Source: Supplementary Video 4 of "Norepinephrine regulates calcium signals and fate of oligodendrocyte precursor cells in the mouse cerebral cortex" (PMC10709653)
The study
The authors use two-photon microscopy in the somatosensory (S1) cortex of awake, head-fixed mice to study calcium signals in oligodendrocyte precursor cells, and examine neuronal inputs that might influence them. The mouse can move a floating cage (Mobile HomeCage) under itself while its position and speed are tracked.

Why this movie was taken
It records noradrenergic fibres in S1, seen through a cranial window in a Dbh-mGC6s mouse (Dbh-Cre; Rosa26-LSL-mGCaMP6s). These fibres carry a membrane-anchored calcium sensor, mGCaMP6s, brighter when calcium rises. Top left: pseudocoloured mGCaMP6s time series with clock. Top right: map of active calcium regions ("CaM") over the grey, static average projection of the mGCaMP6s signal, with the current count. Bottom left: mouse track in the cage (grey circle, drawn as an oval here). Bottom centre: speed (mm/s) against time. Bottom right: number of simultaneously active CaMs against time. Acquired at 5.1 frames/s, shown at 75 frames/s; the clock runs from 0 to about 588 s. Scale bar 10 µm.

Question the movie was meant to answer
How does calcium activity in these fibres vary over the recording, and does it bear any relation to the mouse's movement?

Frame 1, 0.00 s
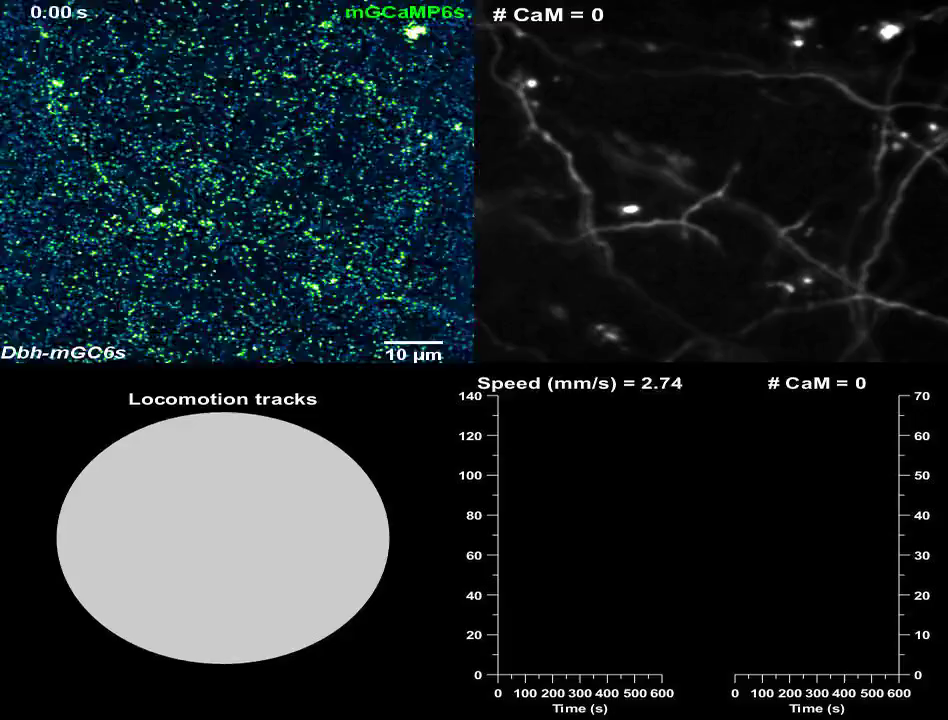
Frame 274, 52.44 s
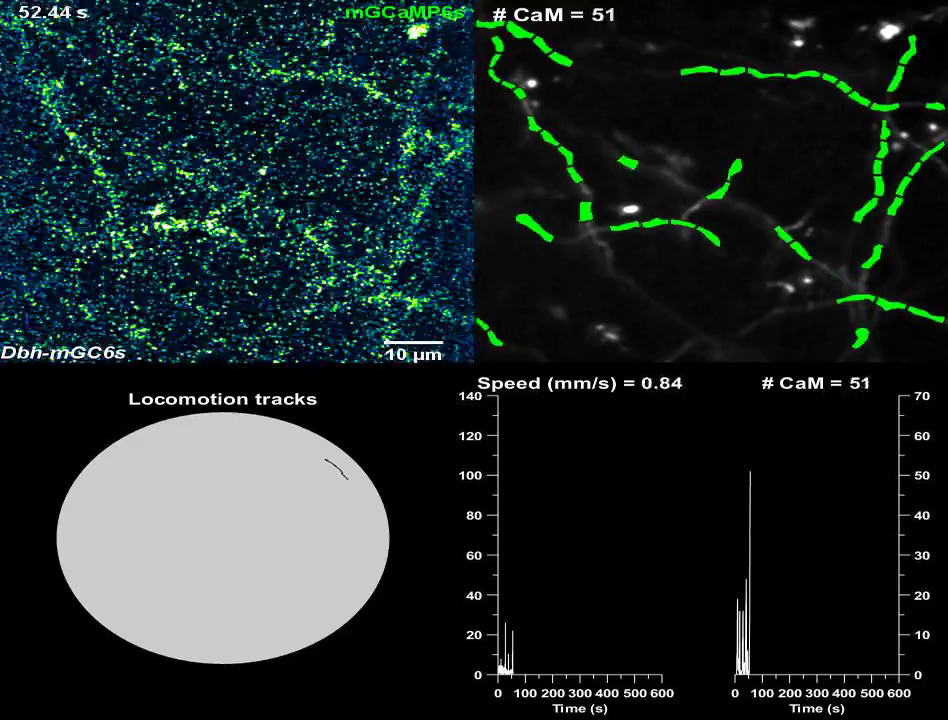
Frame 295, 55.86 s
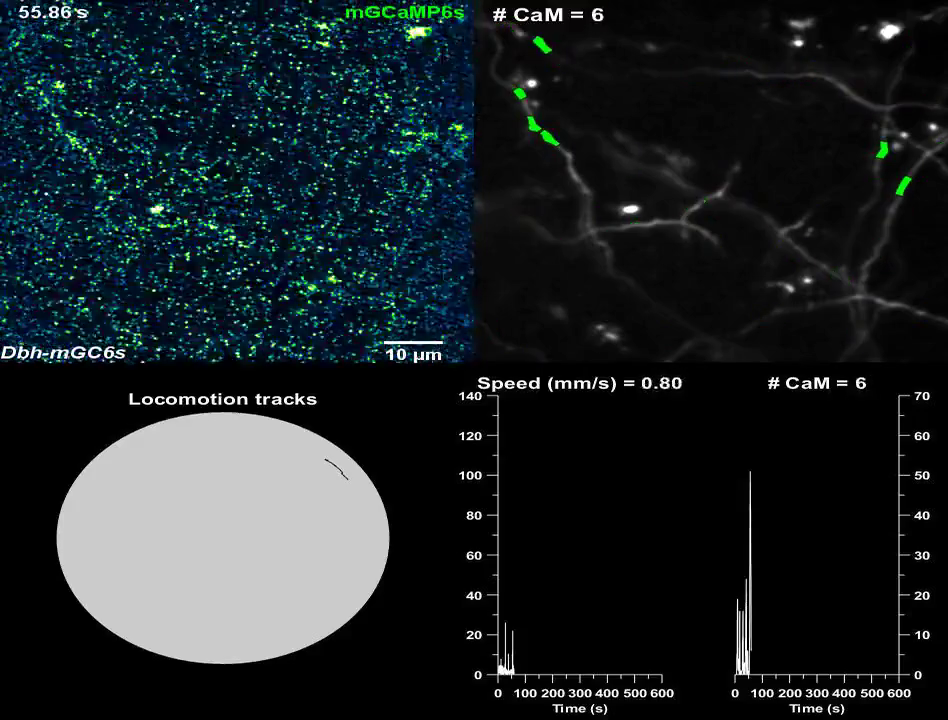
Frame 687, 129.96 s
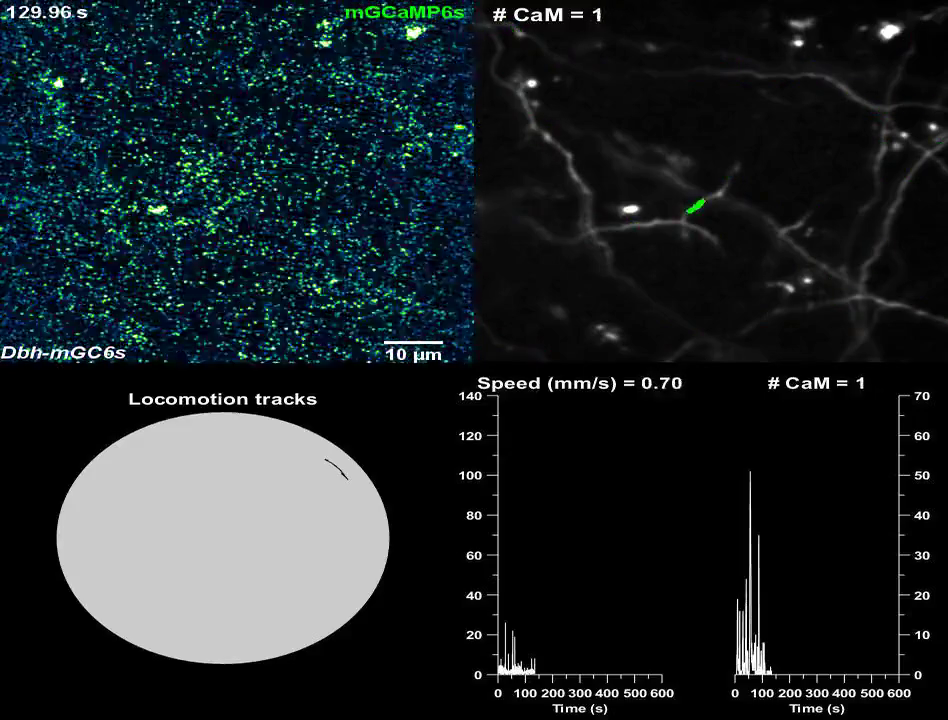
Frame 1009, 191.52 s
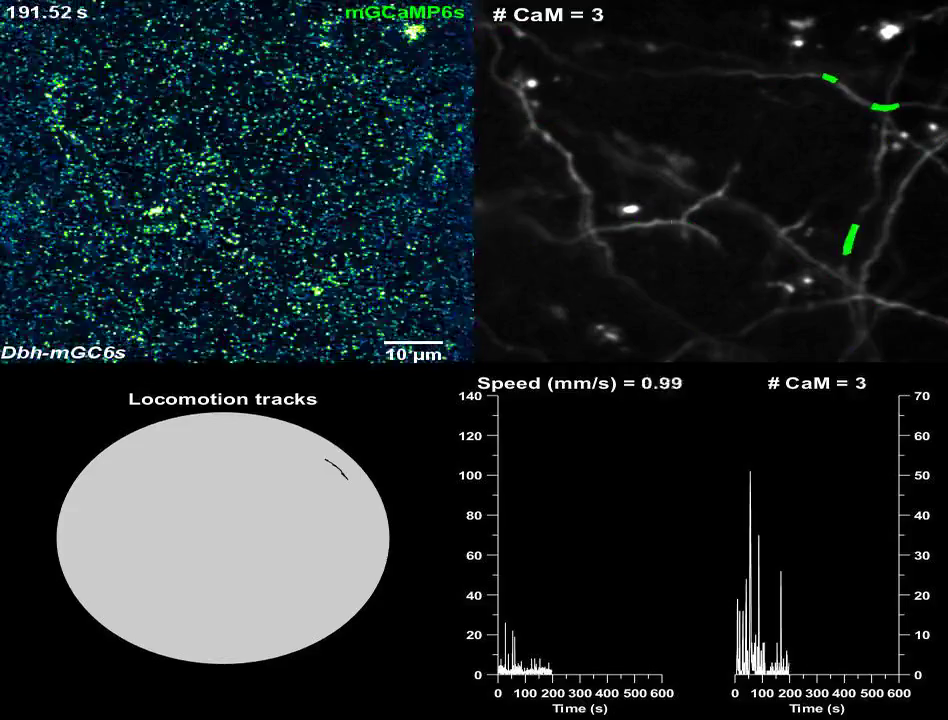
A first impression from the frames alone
The displayed clock may run fast against real imaging time, which would create the growing calcium 'lead' over movement. Seen: frame 3095 is stamped 588.24 s, so the clock advances about 0.190 s per frame. The stated 5.1 frames/s gives about 0.196 s per frame, or roughly 607 s for the same frames. The clock value looks like a rounded or truncated frame interval. Read from the traces, calcium trails the small movement near 52 s by about 1-1.5 s, roughly coincides near 192 s, leads by about 3 s near 290-380 s, and leads by about 5 s near 463-468 s. Inference: if calcium is plotted with too short an interval while speed keeps its own clock, calcium should appear progressively early, which is the direction seen. The size fits only roughly: exactly 5.1 frames/s predicts about 3 s per 100 s, while the pairings suggest about 1.5 s per 100 s, so the true interval may lie between the two, or some pairings are wrong. Biologically, the axons' apparent anticipation of walking late in the recording could vanish or become a lag. Some 'movement-free' bursts, such as 463 s, would become movement-linked.

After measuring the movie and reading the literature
Movie's speed trace drifts out of step
In this movie the running-speed trace is stretched by about 1.5% against the calcium record, so nerve-fibre calcium seems to run ahead of walking by up to about 5 seconds late on; the brain's own jitter, more noisily, drifts the same way, and the printed figure of the same recording shows no such lead, so this is probably a timing fault of the movie.

Noradrenergic axons in cortex light up around the time a mouse walks. In this movie they seem to do so progressively earlier: just after the small movement near 52 s, with it near 192 s, about 3-4 s before it at 290-350 s, 5 s before it at 465 s. If real, that would be a striking growth of anticipation. It is most probably a timing fault in the movie. Raw timestamps, which would settle the cause, were not available.

The growing lead itself is seen. Calcium leads speed in 10 of 12 movement windows, the exceptions being the two earliest, and the lag grows by 0.020 ± 0.004 s per second (Spearman 0.92). One stretch of about 1.5% with a small offset describes the recording (bootstrap 1.015-1.0225); planted data without a stretch return 1.000-1.005.

The brain's own jitter is the useful control, because running shifts tissue on the imaging clock whatever calcium does. Over the whole recording it also runs ahead of displayed speed (scale 1.02), while calcium against motion needs no stretch. This support is moderate: one bootstrap excludes 1 (1.014-1.025), the other does not (0.997-1.030), and 3 of 11 later windows reverse.

Of four other movies, one (Video 3) shows a strong motion drift, 1.04; Videos 1 and 5 are weaker in the same direction, and Video 2 is not significant. Calcium in none of those four excludes 1.

The proposed mechanism is only partly right. The stamp, 0.190 s per frame, runs slow rather than fast, and does not drive the plots: both curves advance together at about 0.193 s per frame. The likeliest cause is 600 s of cage data spread over 608 s of images, predicting 1.013. That is inferred; 1.019 fits equally well, 1.032 does not, and Video 3 needs another number.

Fig. 4f matches this recording. By eye, the late burst sits on the speed spike and bouts begin with calcium, so the figure appears to be aligned differently, and its claim that axons fire in sync with locomotion is not undermined. That the 463 s burst is movement-linked rests on this figure and on the stretch; no clear image motion marks it. Methods mention a start trigger and custom alignment, nothing about drift. Axons rising within about a second before walking is already known (PMC10238096).

What is left is a caution: do not measure calcium-to-movement latencies from this supplementary movie, nor from Video 3.

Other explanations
1) The truncated 0.190 s stamp is the cause, as first proposed. Against: both curves share ~0.193 s/frame, and the full 0.196/0.190 = 1.032 fits calcium worse (r 0.695) than no stretch (0.707). For: a 0.1935/0.190 = 1.0187 version fits as well as the favoured one. About 25% in any form.
2) Real, growing anticipation by noradrenergic axons. For: calcium evidence alone cannot exclude it, and image motion is noisy. Against: whole-recording motion drifts with calcium rather than with speed, and Fig. 4f, by eye, shows no growing lead. A constant lead of a second or so is known (PMC10238096) and may coexist. About 6%.
3) Irregular offsets that look linear. For: residual SD 1.4 s, 368 s outlier, non-monotonic motion lags. Against: Spearman 0.92 over 12 windows. About 5%.
4) Constant start offset only. Against: calcium bootstrap excludes scale 1 in the main movie, and planted scale-1 data do not return the warp. A better fit with a free scale is not itself evidence. About 1%.
5) Image motion is calcium in disguise. Not excluded: there is no static channel. In the main movie the index uses bright spots' displacement and match, which limits it; in other movies it comes from the whole calcium image.

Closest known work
PMC10709653 (source, opened): Fig. 4f shows the same recording without the growing lead; the mismatch is not mentioned in what I read. PMC10238096 (eLife 2023, opened, passages): nearest biology; noradrenergic axon GCaMP6s rises before walking onset, within the preceding second, linked to whisking that precedes walking; it does not report in those passages a lead growing through a recording. PMC10328511 (not opened): LC axons and visuomotor prediction errors. PMC8309758 (not opened; abstract): clock drift between two activity recorders corrected by alignment; same class of timing problem. Left as new: only a caution about timing in these supplementary movies; no new biology.

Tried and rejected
Digit reading failed on wrong crops, fixed in 17-18. Registration edges and noise level did not work as motion readouts: edges are cropped and noise follows calcium brightness. Windowed motion correlations are too noisy to date single bouts. Calcium-vs-speed warps are uninformative in Videos 2, 3 and 5, and do not support the drift in Video 1 (0.975-1.025). The circular-shift null tests that motion and speed are related, not that the scale differs from 1. Figure positions were read by eye, since figure files are not in the sandbox.

